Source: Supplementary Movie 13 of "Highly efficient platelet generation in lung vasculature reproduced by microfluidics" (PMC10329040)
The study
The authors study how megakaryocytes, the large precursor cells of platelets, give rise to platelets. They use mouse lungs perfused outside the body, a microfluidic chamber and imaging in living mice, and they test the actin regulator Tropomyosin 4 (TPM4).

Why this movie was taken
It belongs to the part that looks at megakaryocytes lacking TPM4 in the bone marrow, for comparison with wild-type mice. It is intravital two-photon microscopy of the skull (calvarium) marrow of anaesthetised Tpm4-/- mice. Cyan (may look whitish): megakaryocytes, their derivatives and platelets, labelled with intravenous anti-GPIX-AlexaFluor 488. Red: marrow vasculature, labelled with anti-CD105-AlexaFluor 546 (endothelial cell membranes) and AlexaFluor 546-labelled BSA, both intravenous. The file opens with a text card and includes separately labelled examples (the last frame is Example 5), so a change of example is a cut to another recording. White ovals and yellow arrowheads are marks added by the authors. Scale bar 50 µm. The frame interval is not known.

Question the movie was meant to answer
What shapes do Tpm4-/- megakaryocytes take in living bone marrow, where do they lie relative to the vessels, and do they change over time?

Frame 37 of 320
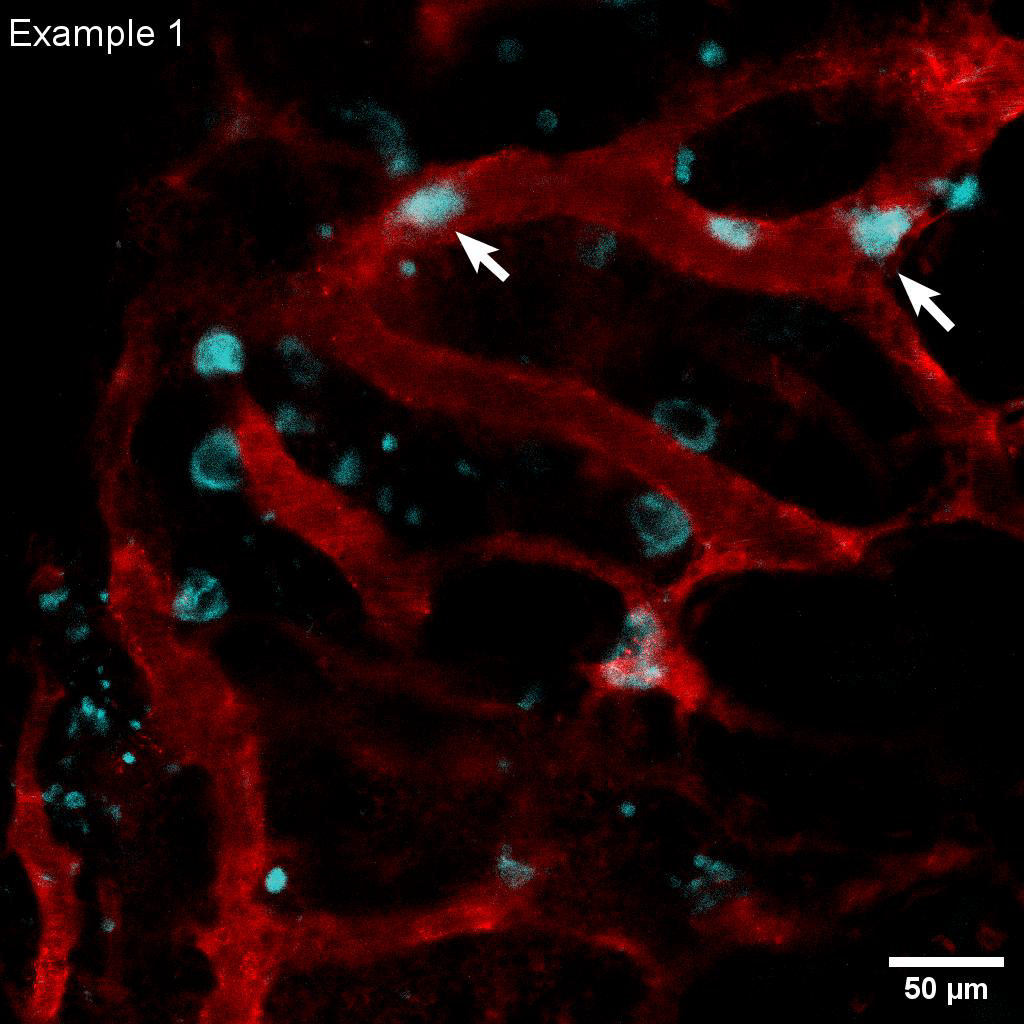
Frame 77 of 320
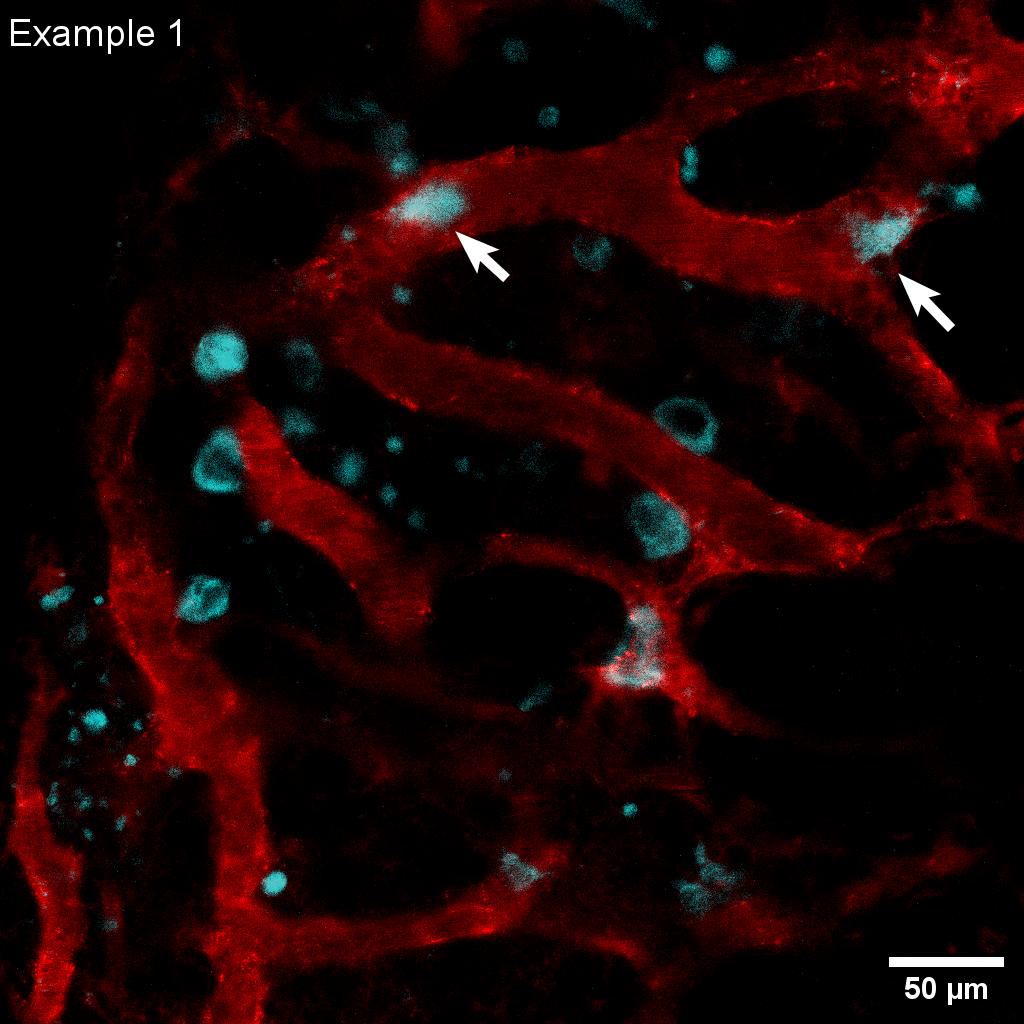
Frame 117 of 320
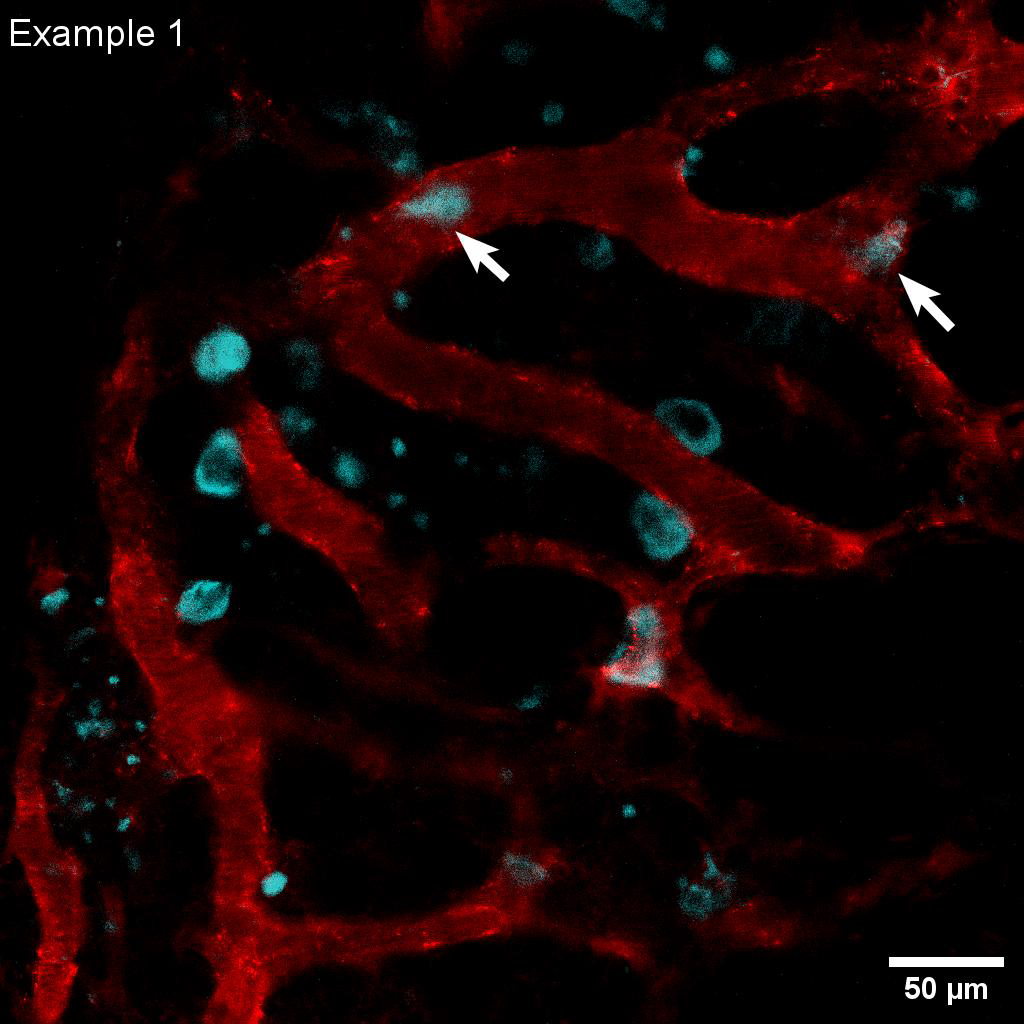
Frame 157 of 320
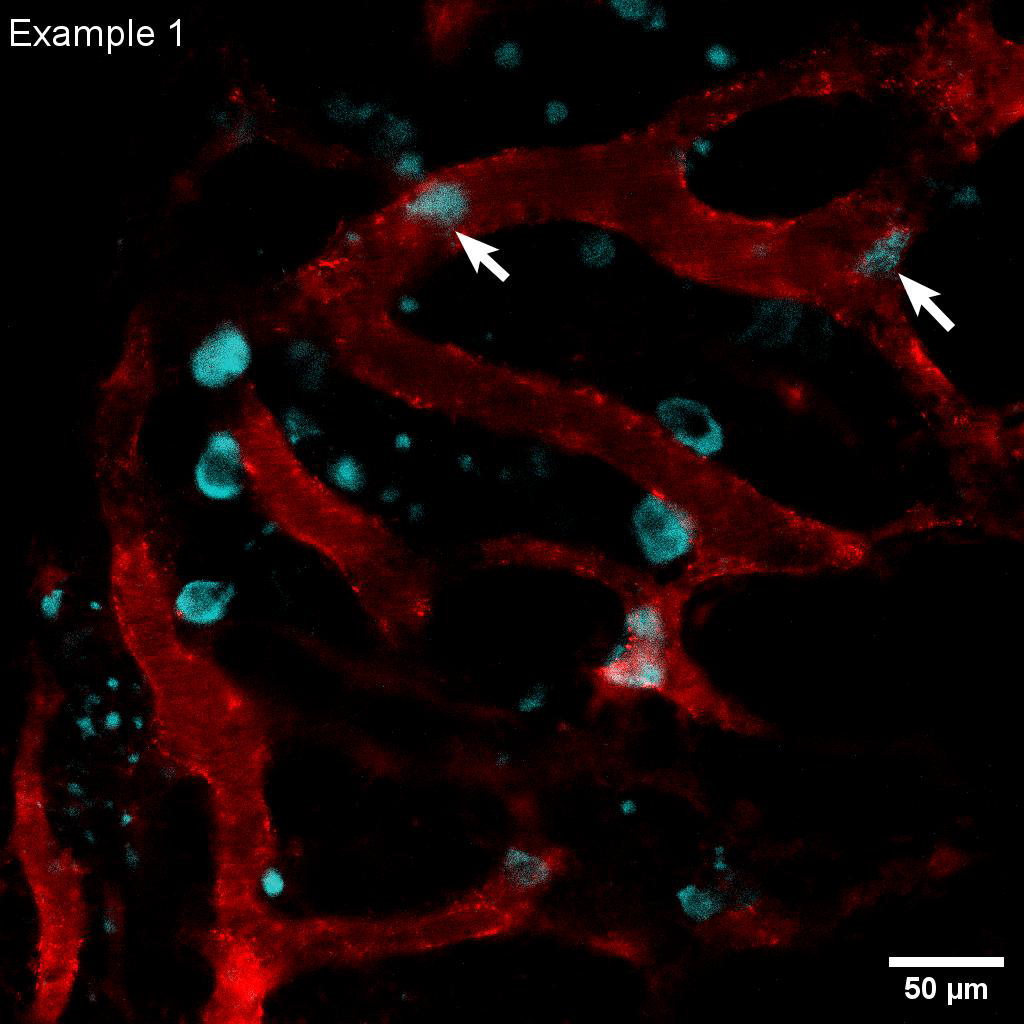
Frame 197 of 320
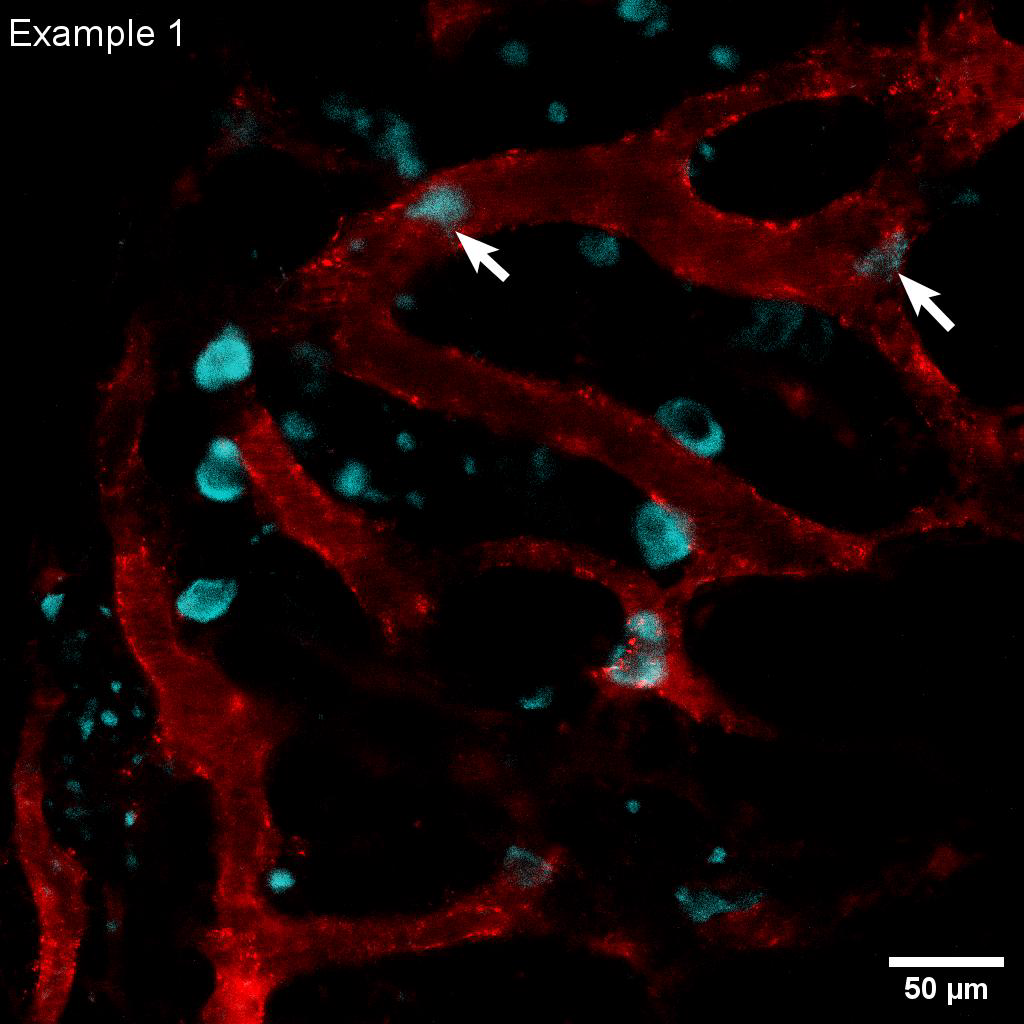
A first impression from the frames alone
A megakaryocyte lodged at a vessel junction slowly resolves into two lobes, with vessel-marker puncta at the waist. The frames show a roughly continuous triangular GPIX mass at the start. From about frame 119 it has a rounded upper lobe set off from a broader lower one, and by frames 192-212 there are two bodies with a notch between them. The lower one has a paler interior, and bright CD105/BSA puncta persist on the indented side. The notes only say that this cell holds its position. Inference: a cell wedged in a constriction may be dividing into two large pieces in place, or cortical constriction or vessel geometry may be shaping it. This would be a slow, large-scale route of fragmentation, different from a thin proplatelet. The puncta could be endothelial contact sites, endocytosed tracer or a phagocyte. A slow depth drift exposing two lobes already present is the main alternative.

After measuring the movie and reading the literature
Cell looks two-lobed; no sign it divides
One platelet-precursor cell stuck at a vessel fork slowly comes to look more two-lobed, but in the imaged plane its lobes never separate, so splitting is not supported, although a slow shift of imaging depth and a real change of shape cannot be told apart.

This concerns one cell in one recording. The test that would settle it, a z-stack with a nuclear label, cannot be run on this movie, and two tests of my own preferred explanation did not support it.

What is seen: the cell sits in a red-labelled sinusoid junction. After following its own motion, waist brightness relative to the dimmer lobe falls from about 0.62 to 0.37, gradually and beyond frame-to-frame scatter. The first reader was right about that. The notch, upper lobe and pale lower interior are, however, already there in the first frames.

What is not seen is division. The lobes are connected at a fixed threshold in 176 of 176 frames, their peaks approach from 57 to 50 pixels, area and total GPIX are nearly constant, and the outline shows no continuing pinch. About half of the contrast gain is a brighter upper lobe; the other half is a dimmer saddle, which is the one measurement that fits thinning. The metric does respond in a wild-type two-piece object (about 0.3 to above 0.7, noisy), and a real departure is visible in the same recording.

Why it changes is not settled. I favour slow depth drift through an already lobed body, at about even odds. Cells elsewhere change section: a ring becomes a capped body, out-of-focus cells appear, a red line becomes a spot. Pattern correlation with their own start ends at 0.64-0.85 in five neighbours and 0.80 in this cell: 2 of 5 changed more, 3 slightly less. Against drift: the notch is the same at opposite phases of the 13-14 frame motion; neighbours do not change in step with this cell; 0 of 4 usable neighbours show a sustained saddle fall of this size, and two show the reverse; several vessel widths are stable. A real but mild shape change is therefore a serious rival (about 35%), and changing stain adds to the picture: 5 of 5 large marrow-space cells brighten.

The bright puncta are real but not a waist structure. They rise from 163 to 294 elsewhere and from 9 to 17 in the cell window. Endothelial uptake or clustering of label would fit and is untested.

The paper pictures this cell, unmarked, in Fig. 8a and does not discuss it; its Methods state no z-stack or drift correction. Large protrusions into sinusoids are known (PMC6211653). Verdict: the contrast change is real, more likely optical than not by a small margin, and in-place division is not supported.

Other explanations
1) Real slow shape change of a lodged cell without division, about 35%. For: steady trend, independent of motion phase, and a saddle fall that no usable neighbour shares. Against: both lobes are there from the start, and other cells' patterns also change. Not separable from drift here.
2) Mainly stain redistribution or tracer washout, about 10%. Field red falls from 28 to 19; 5 of 5 large marrow-space cells brighten, while three GPIX pieces in the upper vessels, arrows masked, fall to 0.61, 0.20 and 0.06. Against: total GPIX of the target is nearly constant.
3) Active division or fission into two large pieces, about 5%. For: the saddle dims 80 to 62. Against: connected in 176 of 176 frames, peaks approach, no continuing pinch, no piece leaves. Thinning along depth is untested. The metric can respond: a wild-type two-piece object reads 0.29-0.30 at frames 221-223 and 0.74-0.98 at 243-251 (noisy peak choice). A real departure (a GPIX body gone between frames 44 and 47) is visible in a check.
One cell versus two touching cells cannot be told without a nuclear label.
Puncta as a constriction site or phagocyte: not supported; the rise is field-wide. Endothelial uptake or clustering of label is an inference.

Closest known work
Nearest opened: PMC6211653 (Brown 2018, passages): megakaryocytes enter calvarial sinusoids as large protrusions, some protruding and retracting over 20 min. Same tissue and scale; it has EM reconstruction, and the passages read describe no in-place two-lobe change. Left as new: only a slow two-lobe contrast change in one junction-lodged Tpm4-/- cell, cause unknown. PMC10329040 (source, opened): same cell pictured, not discussed. PMC10572188 (Liu 2023, opened, passages): embryonic budding, z-stacks with live drift correction; small pieces. PMC7187339 (review, opened, passages): small XY or Z disturbances can mislead in intravital imaging. PMC7614665 (abstract only): preplatelet fission, far smaller. Junt et al. was not opened, only cited by the source.

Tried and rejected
Whole-field registration: missed local motion, redone locally. Motion-phase test and shared-timing test: both failed to support drift. Matched saddle test in neighbours: not shared. My first draft said that neighbours change 'as much or more' in six windows; one window ('ring') was not centred on a cell and is dropped, and of the other five only 2 ended lower than the target. First brightness values for arrowed pieces (0.73, 0.55) included the drawn arrows and are replaced. Vessel widths: mixed, and the junction-right segment is too noisy. First wild-type positive control mostly picked window edges, replaced.

